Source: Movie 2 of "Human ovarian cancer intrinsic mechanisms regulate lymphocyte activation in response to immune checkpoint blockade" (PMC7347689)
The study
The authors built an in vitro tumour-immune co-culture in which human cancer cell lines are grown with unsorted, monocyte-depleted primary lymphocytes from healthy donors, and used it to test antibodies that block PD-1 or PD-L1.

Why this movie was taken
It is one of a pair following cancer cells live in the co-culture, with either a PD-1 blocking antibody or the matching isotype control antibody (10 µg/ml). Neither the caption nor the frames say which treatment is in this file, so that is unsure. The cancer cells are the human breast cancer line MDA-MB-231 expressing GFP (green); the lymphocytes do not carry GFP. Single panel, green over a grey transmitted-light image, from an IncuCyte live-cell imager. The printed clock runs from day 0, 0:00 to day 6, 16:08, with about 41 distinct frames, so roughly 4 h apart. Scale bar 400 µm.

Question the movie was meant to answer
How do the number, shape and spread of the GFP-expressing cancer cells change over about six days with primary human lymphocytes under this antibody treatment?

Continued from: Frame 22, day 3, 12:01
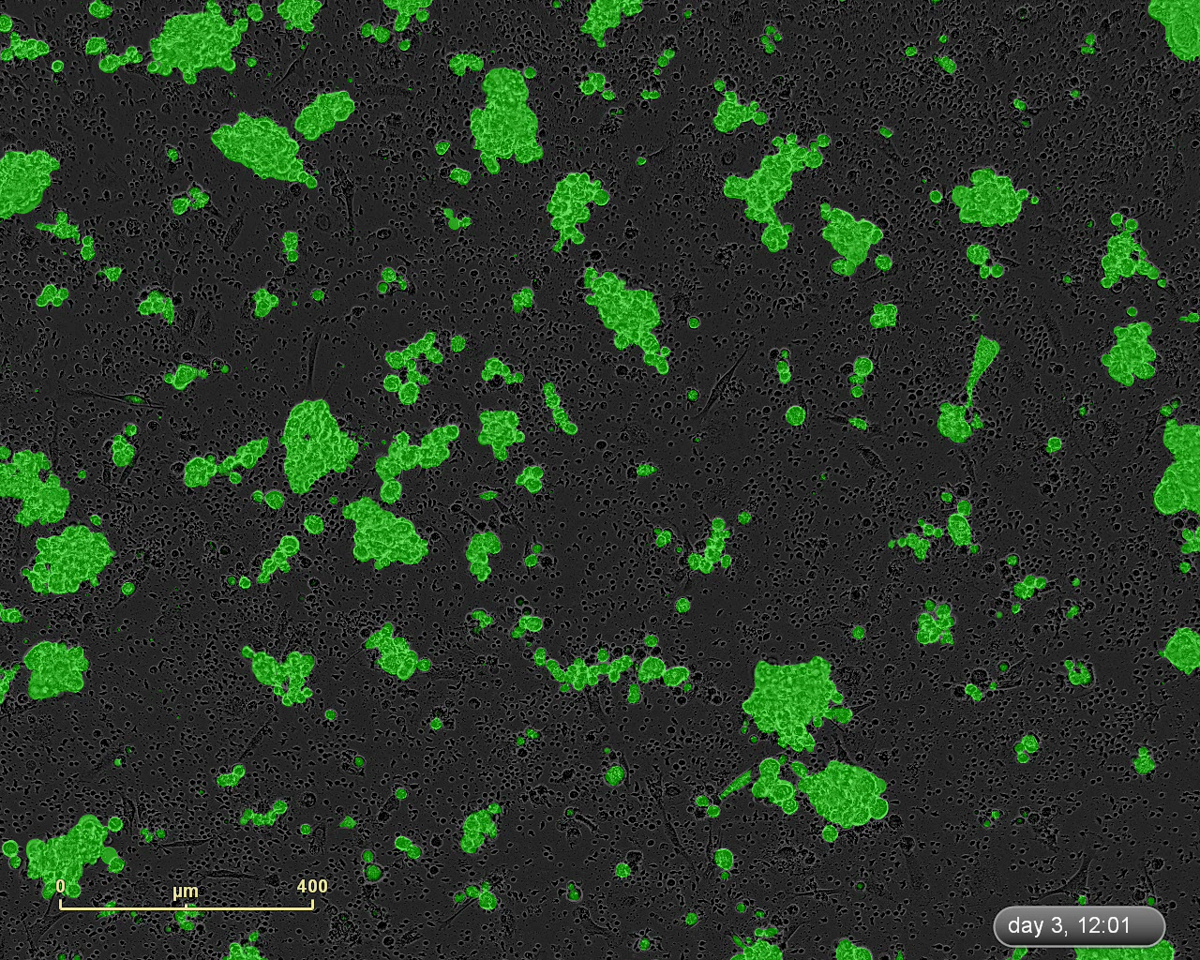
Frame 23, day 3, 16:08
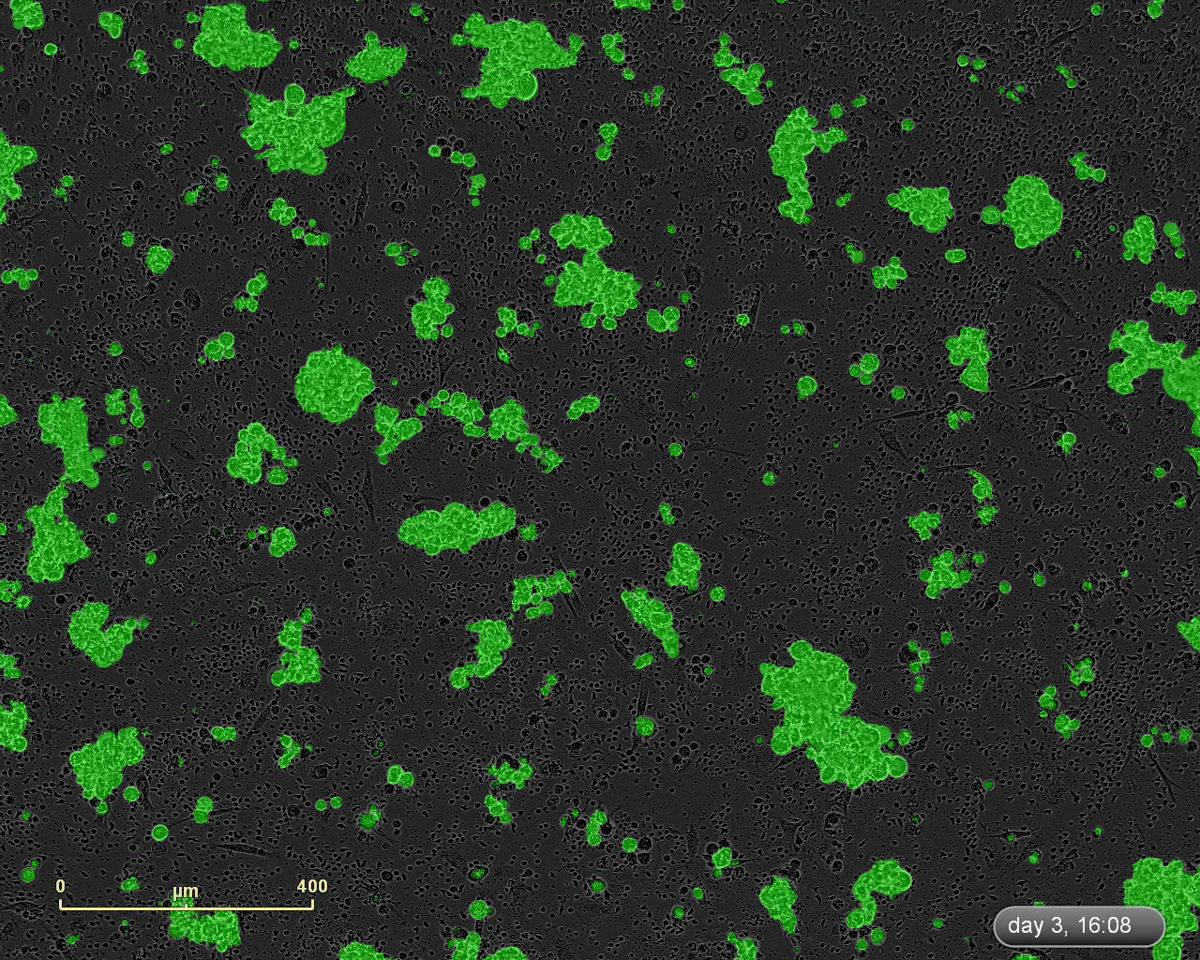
Large tumour aggregates are joining again, so the failure of touching neighbours to fuse at 12:01 was probably delay rather than a lasting barrier. Two that lay apart on the lower right now form one lobed mass about 300 µm long, with both bodies still recognisable. Cell-cell adhesion has apparently bridged them, but tension has not yet rounded the whole. At the right edge a beaded group now touches the large smooth mass, and at the left edge two probable matches are drawn out toward each other across a narrow neck, a contact that could still break.

The 100 µm tapered extension is gone. A compact lobed group lies near its former place, so it probably retracted and pulled its neighbour in, although detachment or drift would look similar.

GFP-covered area is not clearly changed, so this is mainly redistribution. The lymphocytes remain mostly dispersed, with only small crowded patches in both frames and no massing on the merged aggregates, so effective immune attack is still not evident.

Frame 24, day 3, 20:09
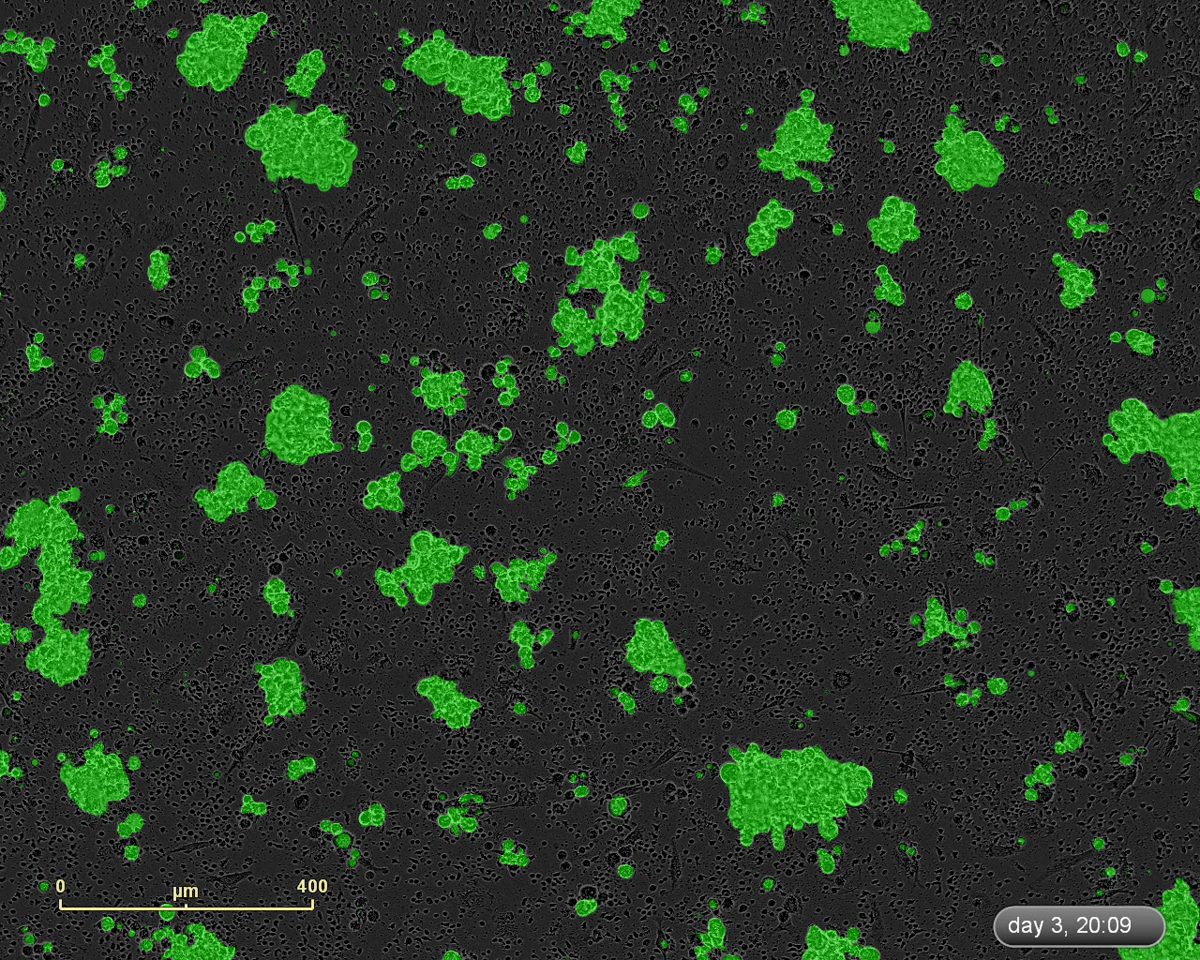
The tumour aggregates are completing mergers that were only begun four hours ago. The lobed mass at lower right has lost its two-body outline and drawn in from about 300 µm to a block roughly 240 by 160 µm, so tension is now reshaping the whole and covered area can shrink without cell loss. At the right edge the beaded contact has become a broad bridge. At the left edge the narrow neck probably held and thickened, and a third body has apparently joined the chain. An elongated group and its compact neighbour in the lower centre have probably fused into one wedge.

Fusion is not uniform: an upper-central pair now probably forms an open, gapped network. One single GFP-positive cell is flattened with tapered ends, so some tumour cells can still spread.

The lymphocytes remain mostly dispersed, but more are enlarging: round unlabelled cells with bodies of 8–12 µm, against about 6 µm for most, are up by about half on the first two days. That could be early activation, since activated T cells swell into blasts in other work. The still larger GFP-negative round cells that hug some tumour groups have been present since day 0, so they are probably dim or GFP-negative tumour cells rather than a new response. Widespread killing is not evident.

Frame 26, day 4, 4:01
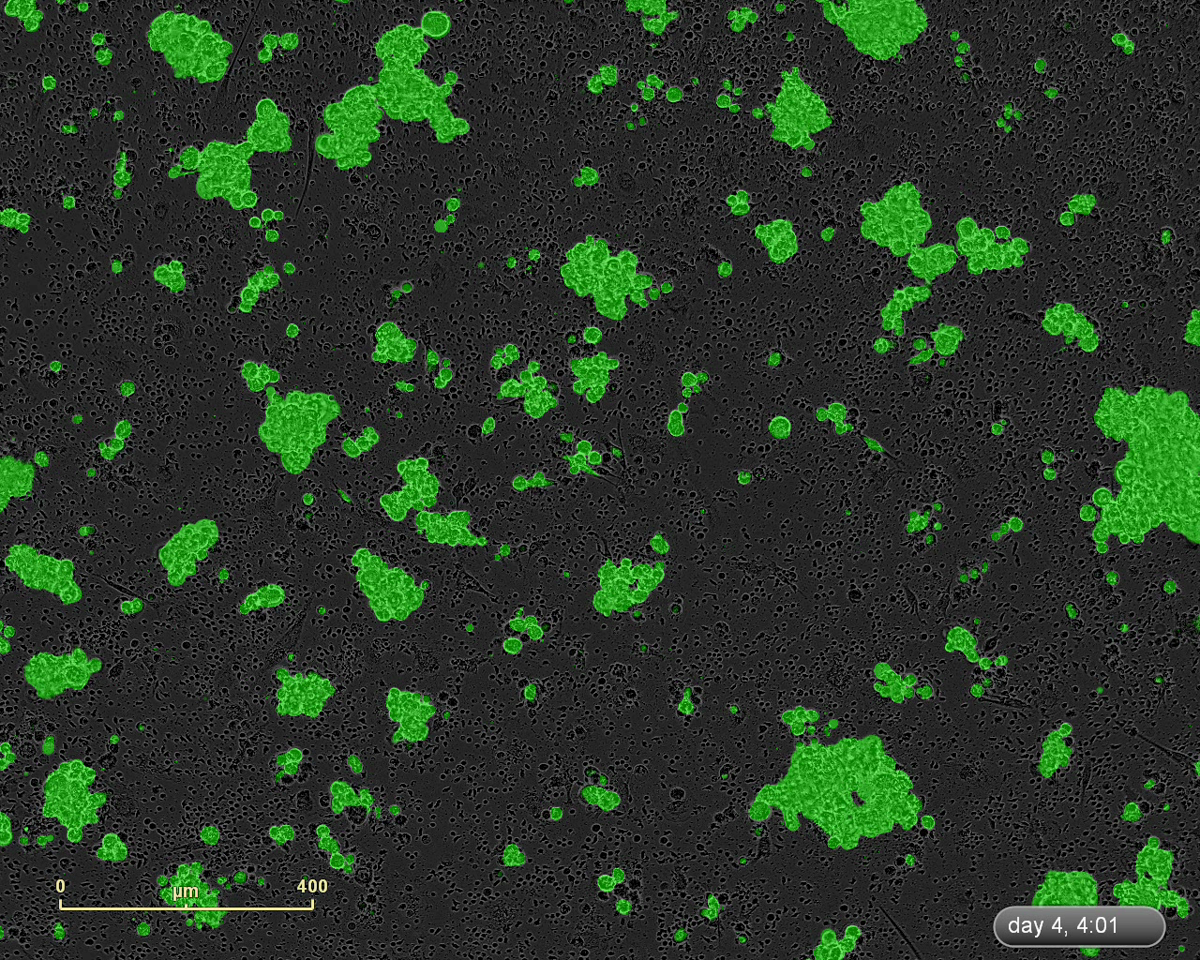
The tumour aggregates keep trading material: adhesion closes some contacts while others tear. In the upper centre, the open, gapped network first became two joined lobes and is now a compact mass about 140 µm across, fitting tension drawing the cells inward. At the right edge the bridged aggregates have filled in to a broad block about 250 µm tall, though drift into view may add to it.

The left-edge chain has separated into at least three bodies, probably because weak junctions gave way to contraction or drift, so the thickening contact I described at 20:09 did not last. At lower right the compact mass has spread to roughly 285 µm, with a side arm and a small internal gap. This could be loosening, a new attachment trapping space, or local cell loss.

Most cells in the aggregates keep GFP, and covered area is not clearly changed. The lymphocytes remain dispersed without large clumps or massing, so the tearing cannot be credited to immune attack or either antibody.

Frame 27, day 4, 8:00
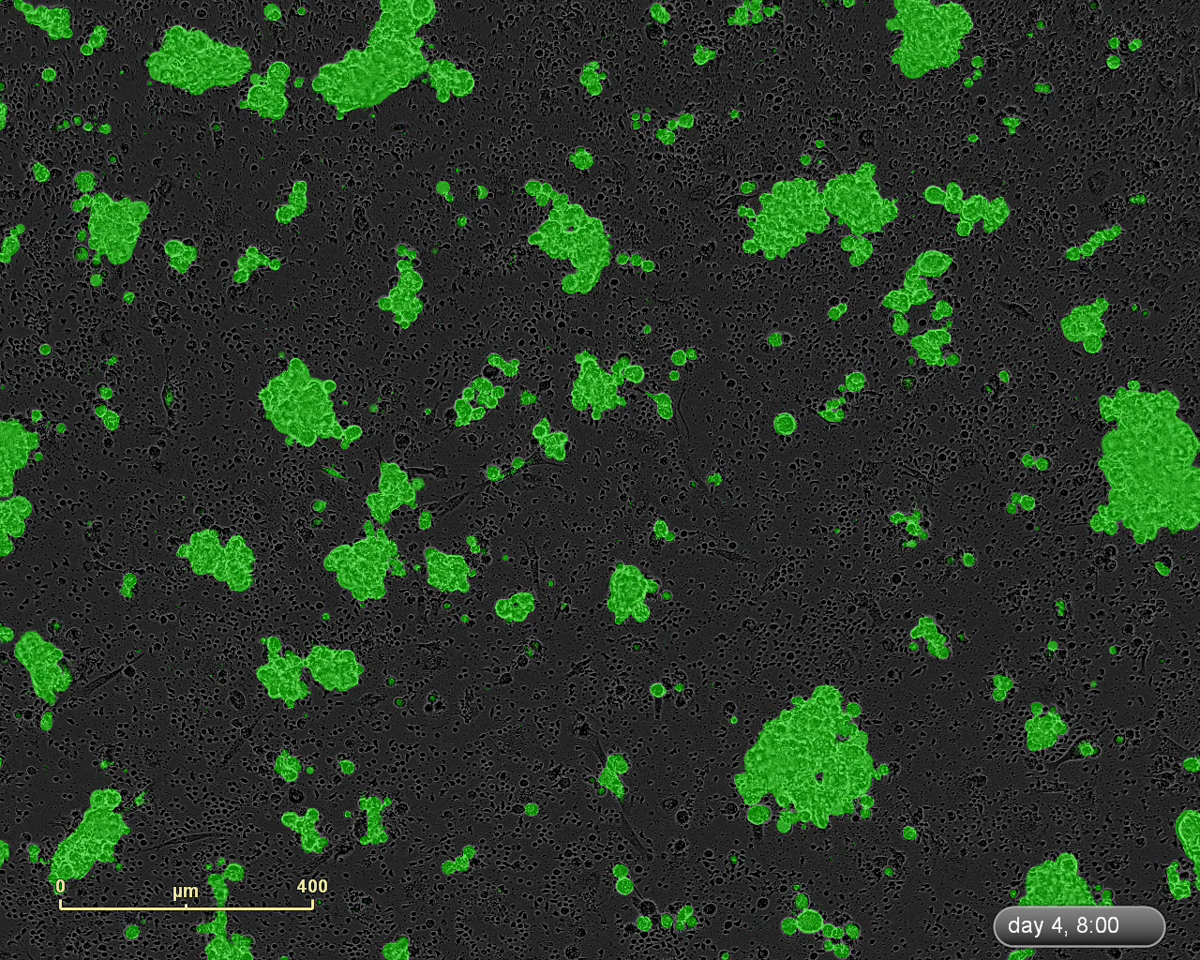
The largest tumour aggregates are rounding up, and at least one is probably still taking in neighbours. The lower-right mass has drawn in its side arm, its long axis shortening from about 275 to 250 µm while its short side widened from about 180 to 230 µm. Its area is up by some 15%, probably because the small group just beside it joined. Its internal gap has shrunk but not sealed, and another opening has formed near the margin. This fits cells closing in around trapped space while new attachments enclose more, though local cell loss is not excluded. The right-edge block has lost its deep notch, and the lobed aggregate at the upper left is now smoother, with a small group beside it that probably came from its side arm.

Weaker contacts still give way: the narrow-necked pair at the upper left is no longer recognisable, probably separated by contraction or drift. The upper-centre mass is curved again and about 180 µm long with a small hole, so its compaction did not hold.

One tapered GFP-positive cell probably persists near the central-left aggregate, evidence that spreading can last for hours. GFP-covered area is not clearly changed. Enlarged lymphocytes of 8–12 µm are now about twice as common as in the first two days, probably activated blasts, but they are spread among the small ones rather than massed on tumour, so net killing is still not evident.

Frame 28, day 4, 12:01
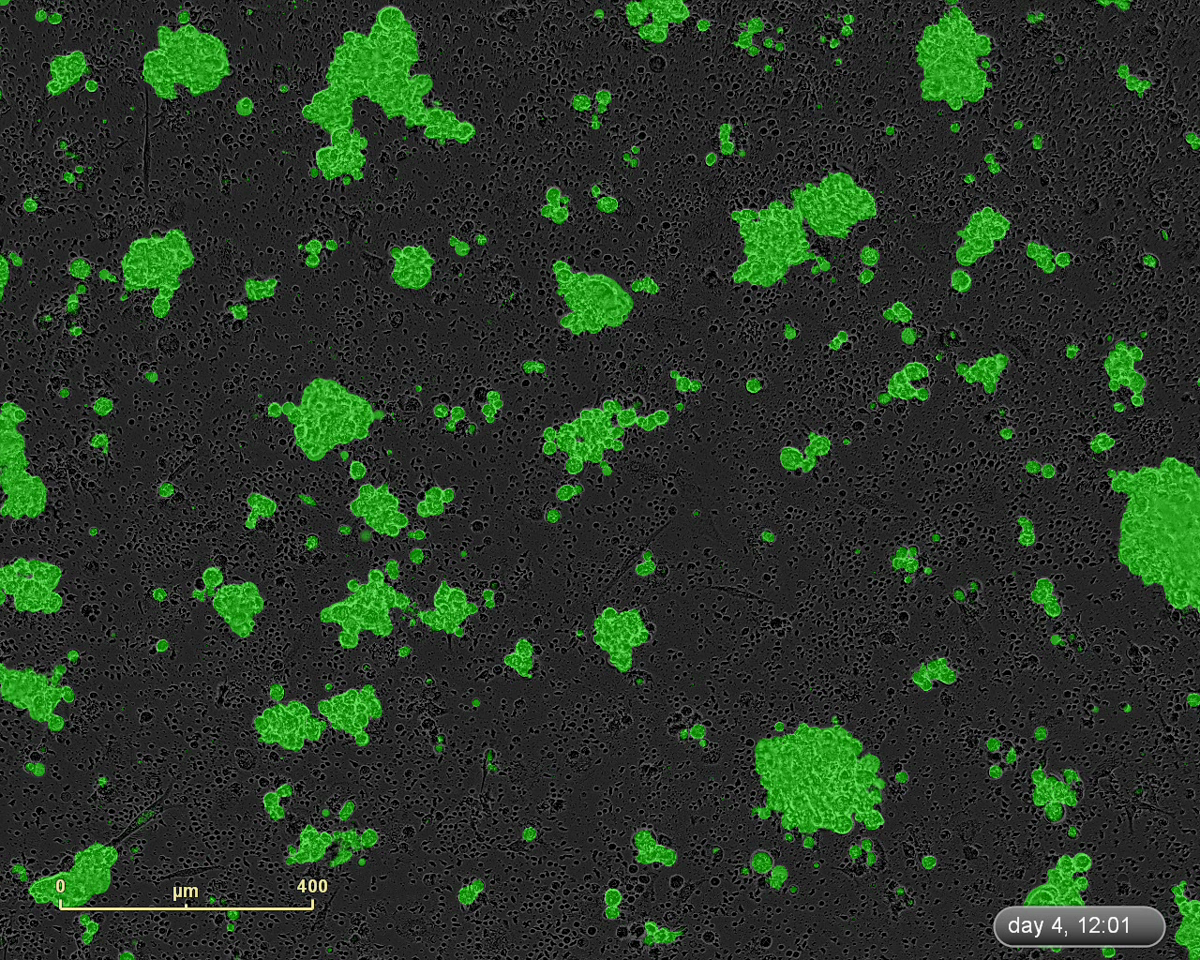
Cell-cell tension is finishing the closure of gaps inside the large tumour aggregates. The lower-right mass has drawn in from about 230 to 200 µm across and its hole is no longer visible, further support for space trapped during attachment. The upper-centre mass has probably folded its curve and gap into a body about 120 µm wide, smooth along one side, so its earlier reopening was temporary.

Adhesion is also rejoining separated groups. The upper-left aggregate now carries two side arms, probably the small groups that lay beside it, one of which may have come from it earlier. Compaction remains uneven: the upper-right pair still shows two bodies, and a central aggregate has become open and beaded.

The tapered GFP-positive cell probably persists, still attached. A few tiny GFP-positive specks lie between two left-centre aggregates and could be dying-cell fragments, but the lymphocytes remain mostly dispersed without massing, so effective killing is still not evident.

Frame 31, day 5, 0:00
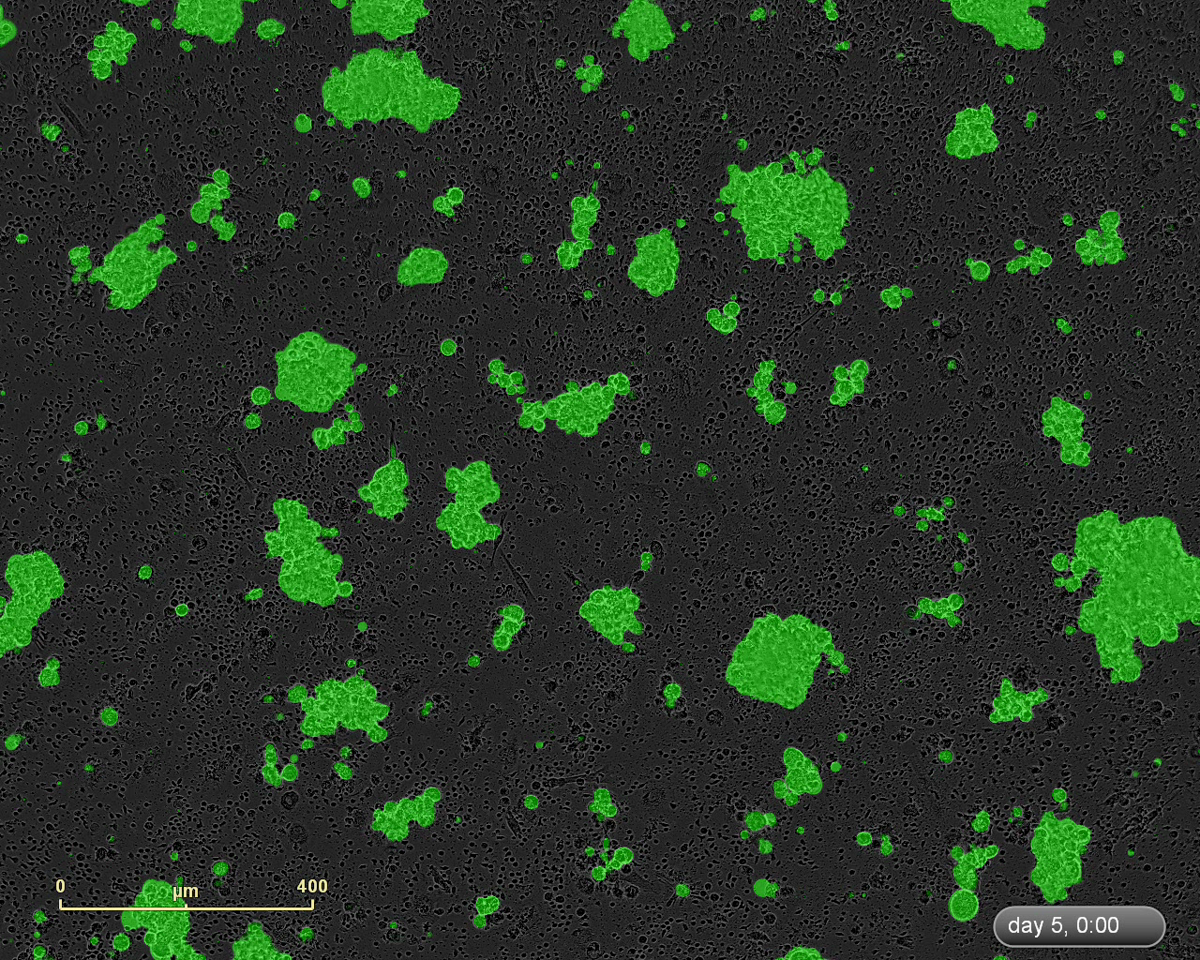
Adhesion and cell tension are turning the remaining paired and branched tumour groups into single bodies. The upper-right pair, two distinct lobes at 12:01, fused within about four hours and rounded by 20:09. By now its margin is notched and fringed with rounded cells, either newly attached or loosening. The upper-left aggregate has probably absorbed most of its side arms, leaving a smooth bean-shaped body about 220 µm long, and the lower-right mass has lost about a third of its area, drawing in from about 200 to 165 µm across and passing through a tailed shape on the way. Left of centre, small aggregates have probably joined into a lobed mass.

One small group there bears a thin, pointed extension, probably a cell gripping the surface or a neighbouring spindle. A round GFP-positive body near the lower right, about 45 µm wide, could be a swollen or polyploid cell.

The lower-right mass may shrink by stacking, by shedding or by losing cells; GFP shows as simply present or absent here, so its persistence cannot rule out some death. Enlarged lymphocytes are now about two and a half times as common as at the start, which fits a building T- or NK-cell response. They show no preference for the tumour margins, so neither killing nor an antibody effect can be claimed.

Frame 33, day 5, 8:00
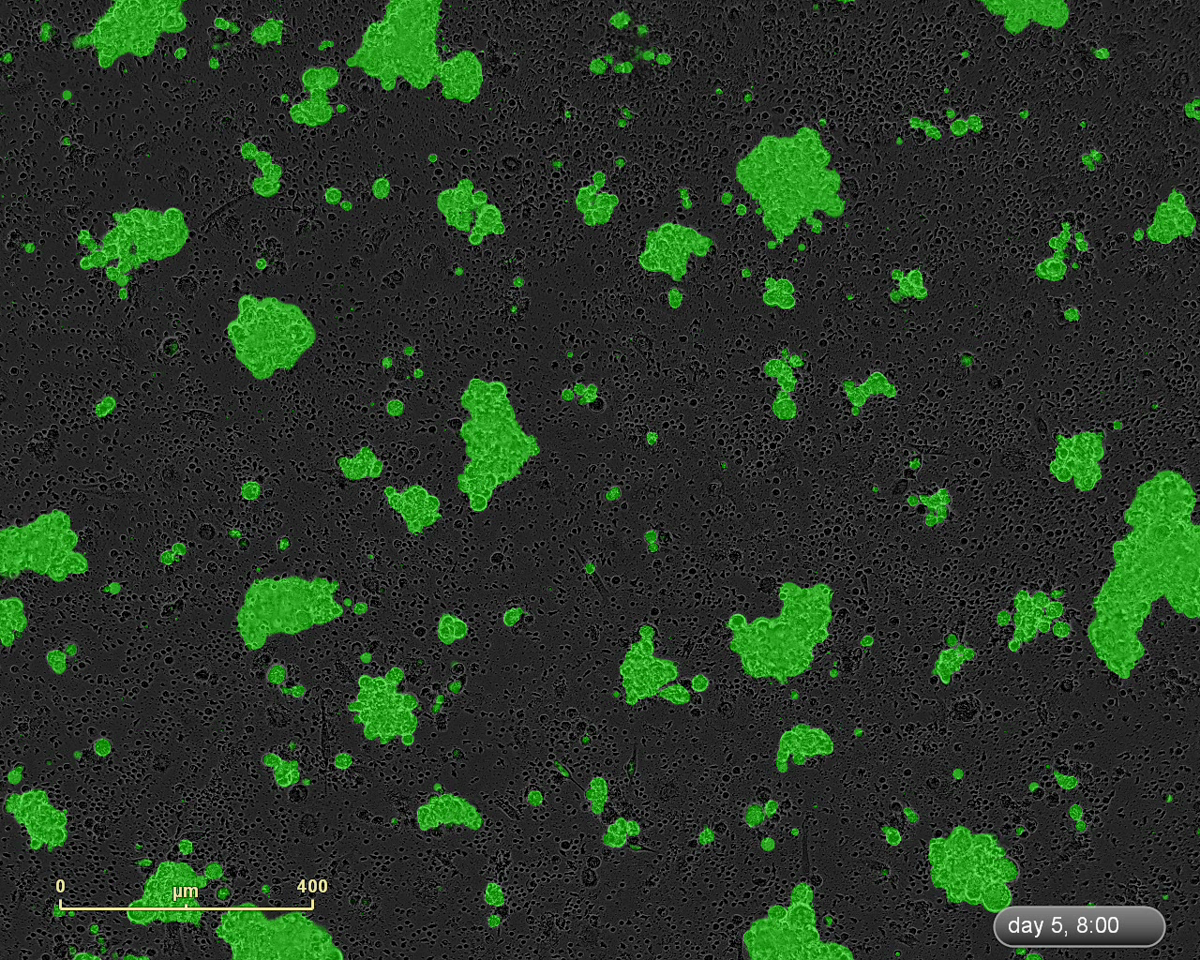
Cell-cell adhesion is still building larger tumour bodies, while established ones change shape instead of settling into spheres. Near the centre, the two-lobed group first came up beside the neighbouring aggregate, and by 8:00 the two have probably fused into one mass about 205 µm long; drift likely brought them together. The upper-left bean-shaped body has joined an aggregate at the top edge. The upper-right mass has lost most of its fringe and narrowed, favouring uptake of attached cells over general loosening, though some shedding is possible.

Compaction is reversible: the lower-right mass has gone from a near-block to a notched crescent, and the right-edge block has opened into an arch, through uneven tension, new attachment or local cell loss. The pointed extension left of centre disappeared by 4:01, so that grip was probably transient. The 45 µm round body met an aggregate and probably joined it.

GFP persists in the large masses, and lymphocytes remain mostly dispersed, so net killing is still not evident.

